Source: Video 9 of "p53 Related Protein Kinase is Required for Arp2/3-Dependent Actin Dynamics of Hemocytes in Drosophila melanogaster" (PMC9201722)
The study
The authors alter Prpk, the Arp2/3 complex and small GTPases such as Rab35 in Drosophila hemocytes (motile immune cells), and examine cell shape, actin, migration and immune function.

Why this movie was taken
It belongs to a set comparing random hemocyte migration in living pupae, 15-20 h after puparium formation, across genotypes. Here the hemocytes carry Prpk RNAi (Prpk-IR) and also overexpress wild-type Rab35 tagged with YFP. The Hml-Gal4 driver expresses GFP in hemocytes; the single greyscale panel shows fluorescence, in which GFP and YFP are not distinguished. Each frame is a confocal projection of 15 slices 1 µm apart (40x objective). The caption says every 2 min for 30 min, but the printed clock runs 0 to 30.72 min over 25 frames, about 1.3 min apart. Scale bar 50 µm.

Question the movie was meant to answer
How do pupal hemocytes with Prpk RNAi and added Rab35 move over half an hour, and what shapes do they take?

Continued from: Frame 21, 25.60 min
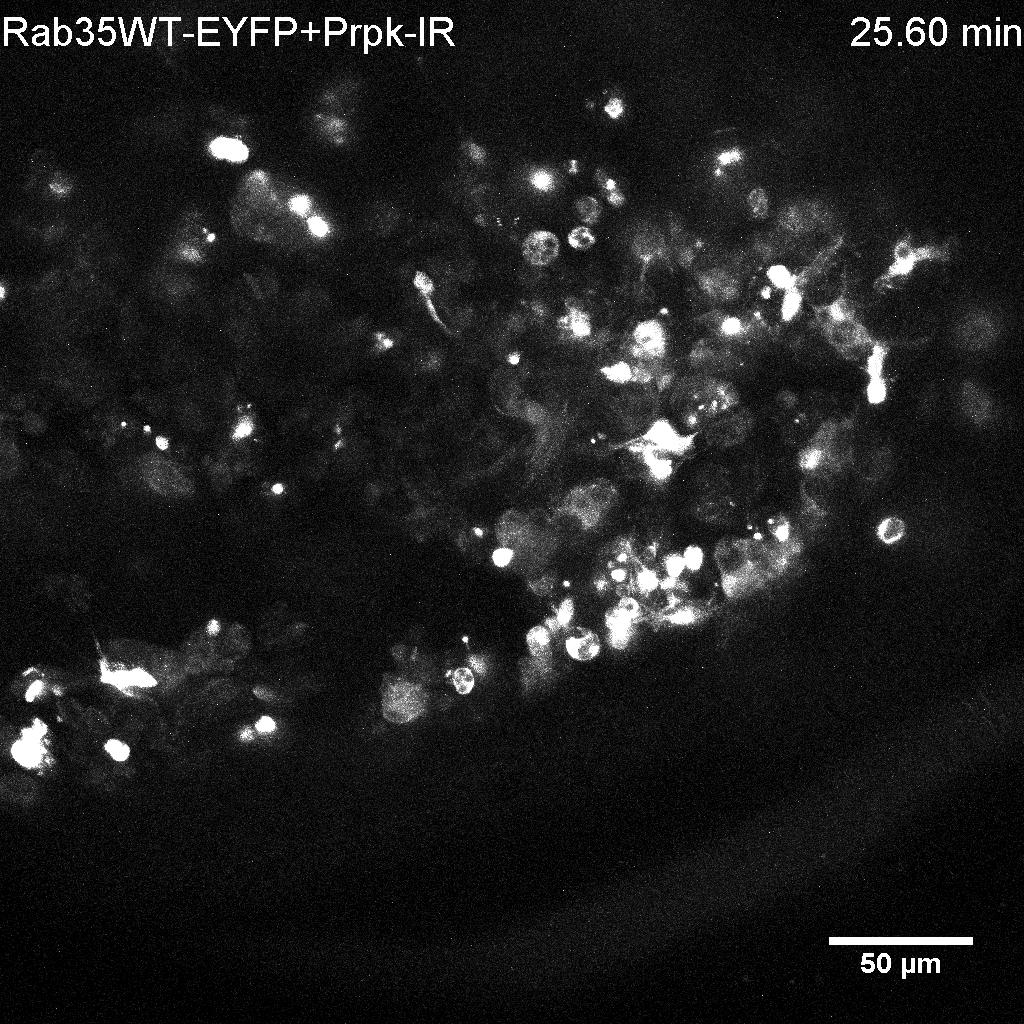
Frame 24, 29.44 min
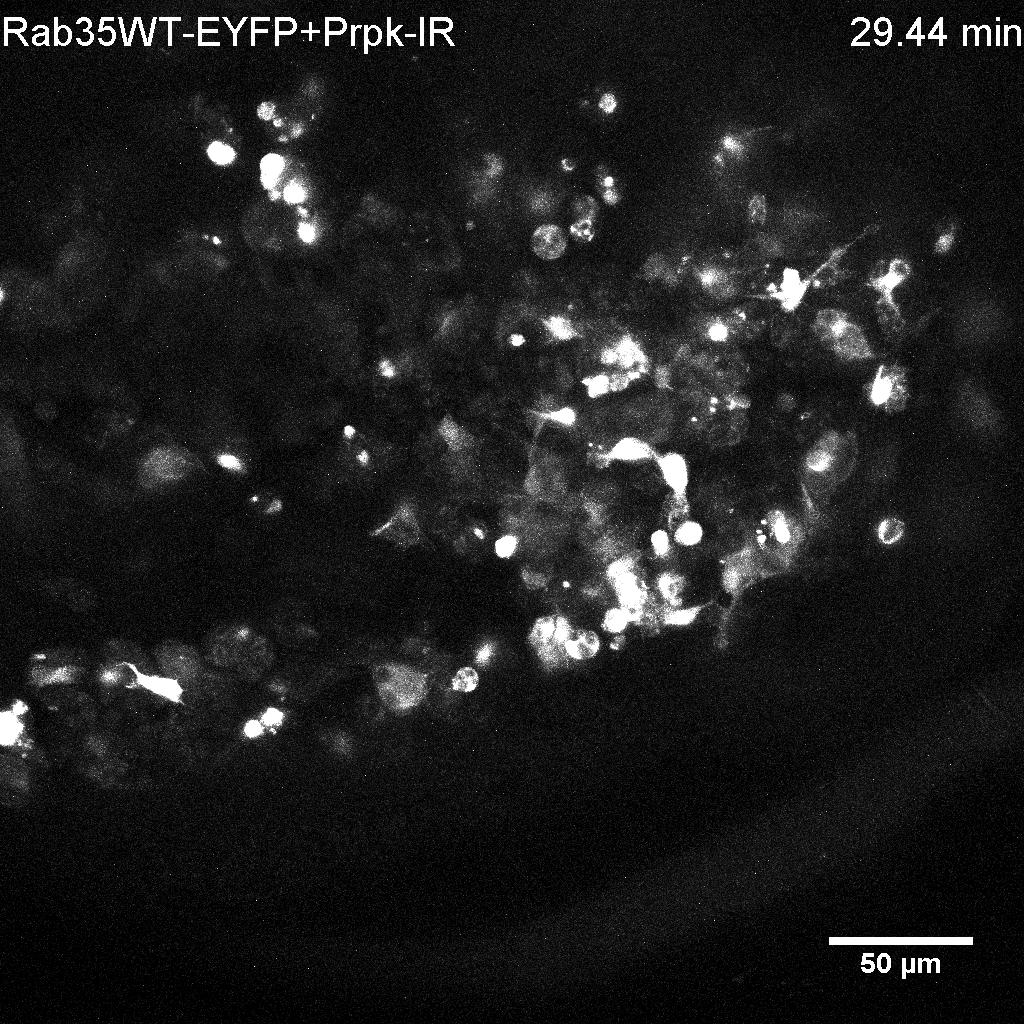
The hemocytes still mix directed bursts with reshaping in place. The tadpole-shaped cell pulls its body about 17 µm toward its own thin process in 2.6 min, roughly 6 µm/min, rounding up as the process shortens. Its "tail" was therefore a leading arm, and contraction probably drew the body along it. The cell is gone by 29.44, probably out of the imaged depth. The lower compact cell does the opposite: at 26.88 min blunt lobes appear at its former rear, and by 29.44 it has moved about 10 µm that way, leaving its fine process behind. It has probably reversed polarity, so thin processes can lead or trail.

The triangular mass grows branching processes on two sides, then becomes two lobes joined by a narrow neck, reaching over 40 µm. Because a small second body had come to abut it by 25.60 min, two overlapping or adhering cells pulling apart is the likelier reading, though one cell stretched between opposing adhesions is possible. The outer skirted cell pulls in its column and now carries a ragged edge on the outer side, so it changes polarity again. Round vacuole-bearing cells shift only about 4 µm or less.

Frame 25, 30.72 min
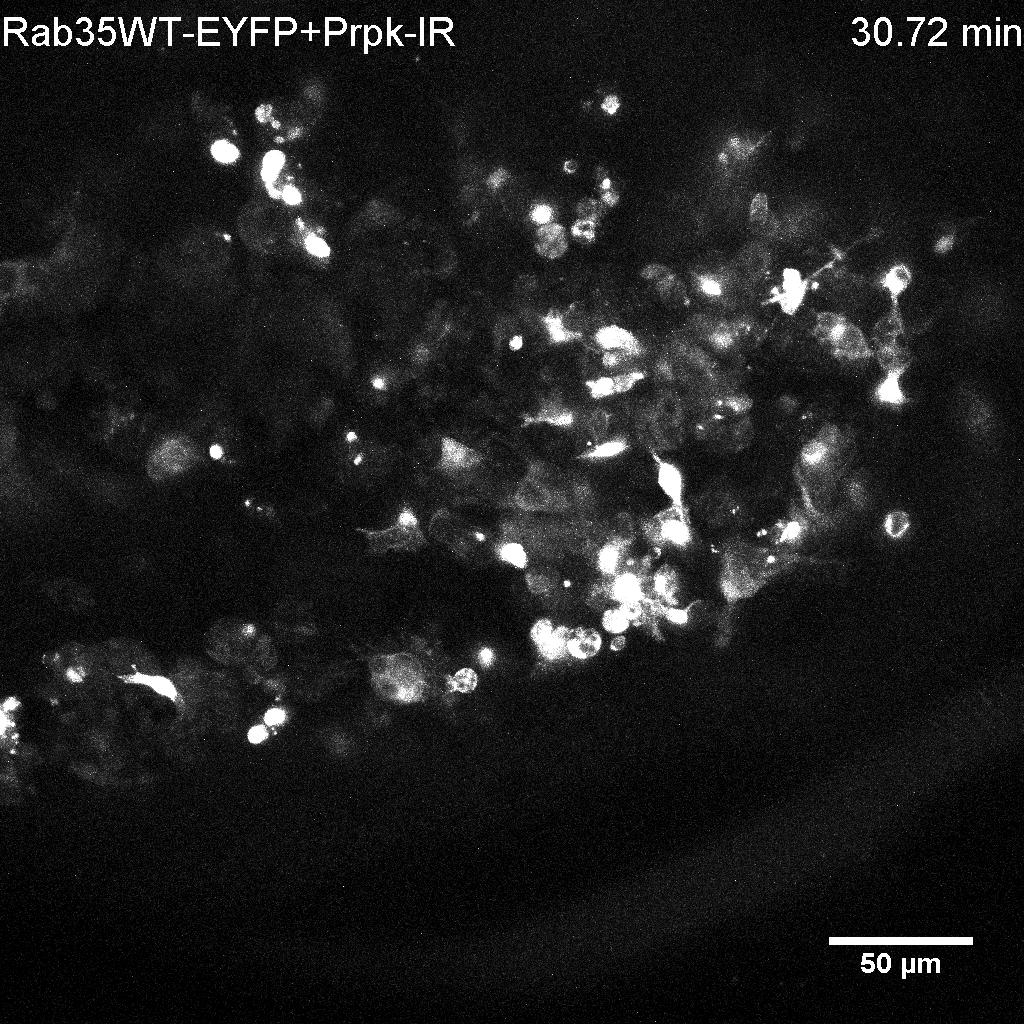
The hemocytes end the half hour still remodelling. The two-lobed body loses its neck and becomes two spindles, about 18 and 28 µm long, separated by roughly 8 µm. This favours two overlapping or adhering cells pulling apart over one stretched cell, although without a nuclear marker, division or fragmentation cannot be excluded. The larger spindle's lower process reaches a bright round cell, so a new contact is possible but unproven in the projection.

The upper cell with the long process keeps its body in place while the process thins and looks beaded, probably as its cytoplasm withdraws. The outer skirted cell swaps its ragged edge for a smooth flare, changing shape with little travel, while a vacuole-bearing cell above it sends a dim, lacy process down to it. A bright round cell appears abruptly beside a nearly still vacuole-bearing cell, probably from another depth.

Overall, these cells can extend, retract and move in bursts, but sustained directed travel is rare. They reshape far more than cells do in the paper's movie of Prpk RNAi alone and about as much as cells with added Rab35 alone, which fits Rab35 restoring protrusive activity; one movie per genotype cannot prove it.

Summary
Pupal hemocytes normally crawl by extending actin-rich protrusions, adhering at the front and contracting the rear. Here, with Prpk RNAi and added Rab35, the hemocytes extend and retract within minutes, but these steps only intermittently become travel. At 0 min compact, spiky, fan-edged and vacuole-bearing cells are mixed. A spindle about 40 µm long contracts toward its tapered end by 7.68 min, then probably the same cell follows that process until 19.20, covering about 50 µm at 3-4 µm/min. A bright cell crawls behind a ragged lamella for the first 6 min, and an outer skirted cell travels, turns and travels again between about 6 and 22 min. Others move in bursts of 3-6 µm/min or faster: a rod jumps about 15 µm toward its fan by 19.20, a star-shaped cell moves toward its fringe by 25.60, and a tadpole-shaped cell follows its own process about 17 µm before disappearing. By 30.72 min a two-lobed body has become two spindles and reshaping continues. Most vacuole-bearing cells stay nearly still, with one clear exception at the outer margin.

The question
This movie answers the question well for shape and partly for movement. The hemocytes move unevenly: many shift less than a body diameter between notes, several make bursts of about 9-20 µm, and only a few travel further. They take round, spindle, star, wedge, tadpole and branched shapes; thin processes are common, and broad fans are fewer and last minutes. Crowding, depth changes and cells entering or leaving make long tracks uncertain. The paper's companion movies give a first comparison. The brightest tenth of the field overlaps itself 4 min later by about 40% here, 36% with Rab35 alone, 58% in control and 79% with Prpk RNAi alone. Added Rab35 thus goes with restored, even raised, shape turnover in Prpk RNAi cells. Cells here also look smaller and rounder than in control or Rab35-alone movies, so shape is probably not fully restored. With one movie per genotype, differing fields, labels and magnification, and a measure that mixes travel with reshaping, this suggests rescue but does not prove it.

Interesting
1. Four vacuole-bearing cells tracked in the clusters and above them end about 1-11 µm from where they began, but a round one at the outer margin travels about 40 µm without visible protrusions. Load alone therefore does not fix motility; anchorage to neighbours may matter more, and passive carriage is possible. Compartments also occur in control and Prpk RNAi movies, so added Rab35 is not needed for them. Fairly certain of the motion, not the cause. Test: track speed against vacuole volume and cell contacts, with lysosomal and cell-death markers.

2. Thin processes can lead or trail, bodies sometimes follow them minutes later, and one cell reverses direction. Front adhesion and rear contraction may therefore be loosely coupled. Moderately sure, from a few cells. Test: image actin, myosin and adhesion reporters together, then reduce myosin activity.

3. Some bright cells spread along or round up beside large dim bodies, as the wedge and the former spindle do at 19.20 min. These bodies are probably larger hemocytes, since control hemocytes reach that size, and may serve as substrate, partner or prey. Low confidence, because projection hides depth. Test: label hemocytes in two colours and examine single slices.

